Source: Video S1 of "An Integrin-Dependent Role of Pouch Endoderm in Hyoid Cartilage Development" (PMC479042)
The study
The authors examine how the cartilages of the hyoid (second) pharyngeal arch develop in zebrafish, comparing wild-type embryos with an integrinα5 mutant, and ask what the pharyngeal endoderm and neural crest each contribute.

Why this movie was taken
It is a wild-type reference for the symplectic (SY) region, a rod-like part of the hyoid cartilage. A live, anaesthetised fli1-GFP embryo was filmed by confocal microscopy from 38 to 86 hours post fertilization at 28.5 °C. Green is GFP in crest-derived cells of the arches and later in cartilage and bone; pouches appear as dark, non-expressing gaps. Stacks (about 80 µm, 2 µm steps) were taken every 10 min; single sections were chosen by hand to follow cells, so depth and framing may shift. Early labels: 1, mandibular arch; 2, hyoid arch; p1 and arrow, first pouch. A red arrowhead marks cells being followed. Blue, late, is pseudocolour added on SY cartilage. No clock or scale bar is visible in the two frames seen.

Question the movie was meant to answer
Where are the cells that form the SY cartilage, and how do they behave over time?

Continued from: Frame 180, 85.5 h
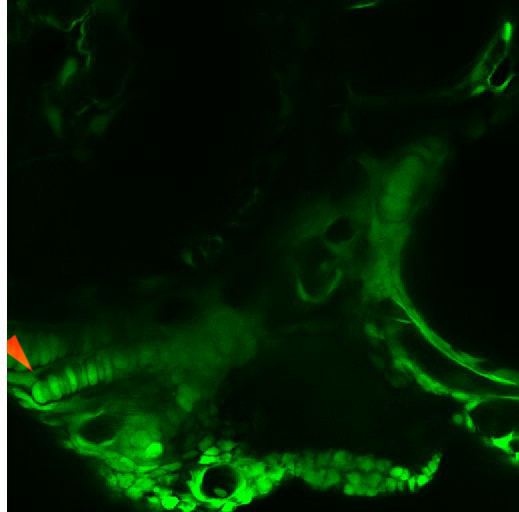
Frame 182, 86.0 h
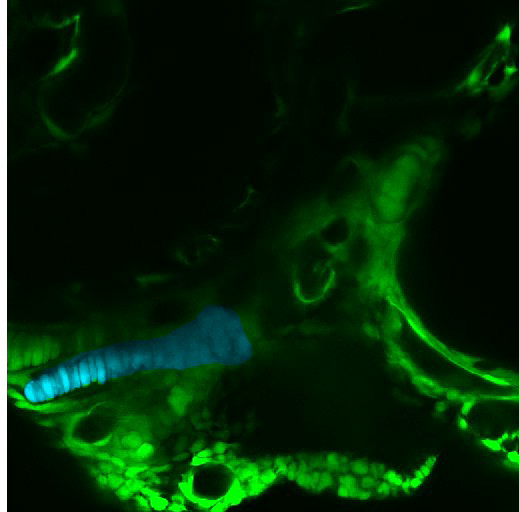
The symplectic ends the movie as a mature-looking cartilage rod, with no sign of growth or rearrangement in this last half hour. The authors' pseudocolour, an annotation rather than a new signal, follows it from the rounded tip cell through the single-file discs into a broad, dim base, supporting my view that the rod's rear was hidden rather than newly built. Transverse borders farther back sharpen by 85.7 h as lined profiles around the eye change, so a new section explains them. The tip's slight advance mostly matches that of both ventral lumens.

Over the whole movie, likely precursors began as packed hyoid crest at the ventral end of p1, stacked by about 69 h, and then kept their order as the lower face grew forward. That position would suit endodermal signalling, which this wild-type reference cannot test. Intercalation is probable but was never traced.

The small GFP-positive body leaves the posterior lumen by 85.7 h, favouring a circulating cell, though section drift could remove it.

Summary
Fli1-GFP-positive cranial crest in the hyoid arch builds the symplectic by ordering packed mesenchyme into a single-file rod. In the zebrafish mandibular arch, prechondrocytes stack by intercalation, with little division, at 48–56 h and are stable by 66 h (PMC4207671); here only the resulting order is visible. At 38 h the hyoid crest is compact beside the first pouch. That view is held for the first 21 frames, so labelled ages then run ahead by up to 5–6 h, shrinking to about 2 h at 69 h if later steps are even. From 44 to 60 h on the labels, likely precursors remain unstacked at the pouch's ventral end, while nearby crest forms elongated rows and sheaths unlabelled tissue. From about 56 h their front creeps forward, and plump cells are distinct at its tip by 60.5 h. Short cells line up by 66.9 h, as the front pushes past the anterior ventral vessel lumen, and form a nearly single-file row by 68.8 h and a disc-like stack by 71.4 h. The rod is clear by 77.5 h. It then moves forward largely with neighbouring vessels, so growth of the lower face probably carries it. Meanwhile the mandibular arch makes a similar stack, and posterior hyoid crest forms an opercular flap. Pouch signals support chondrocytes of the adjacent hyomandibular plate in other work (PMC11919851), but were not visible or tested here.

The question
The movie answers this partly. Likely symplectic precursors lie in the hyoid crest at the ventral end of the first pouch, which the arrowhead marks from the first live section. They remain packed cells there (51.3 h), form a rounded tip (60.5 h), advance about one lumen width relative to the anterior ventral vessel between 59 and 69 h, stack (66.9–71.4 h) and become the front of the rod pseudocoloured at 86.0 h. From about 69 h the front cells keep their order. The link before about 60 h rests largely on the authors' arrowhead, because single sections, depth shifts and vessel streaks prevented me from tracing individual cells. Individual migration, division, intercalation and the origin of the rod's base therefore remain unresolved.

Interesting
1. A probable pulsating vessel borders the precursors throughout. A companion section shows its two anterior lumens as one vessel with a branch into the hyoid arch, which probably explains the posterior lumen too. The precursors first advance past the anterior lumen, then move with it. The vessel could supply signals or mechanical cues, or simply share the same growing tissue. I am confident it is a vessel, but not that it has a role. Test: an endothelial reporter, then embryos lacking circulation or endothelium.

2. Forward movement has two phases. Before about 69 h the front advances relative to the vessel, as extension would predict. From 69 to 85 h about four fifths of its displacement is shared with the anterior ventral lumen, and its cells keep their order, so facial growth probably dominates. Slight cell enlargement or addition farther back could add length; symplectic cell number is known to increase (PMC3698193). Confidence is moderate, since the rear was often dim and the vessel is a moving landmark. Test: photoconvert single cells and track them in full stacks, with matrix and division markers.

3. Dorsal hyoid crest surrounds a small gap from about 53 to 64.5 h. It may be the future facial-nerve foramen, which the hyomandibular plate is known to have (PMC11919851), with cartilage built around an existing nerve, but a small vessel is equally possible. Confidence is low. Test: image nerve and endothelial reporters together, then ablate the nerve.

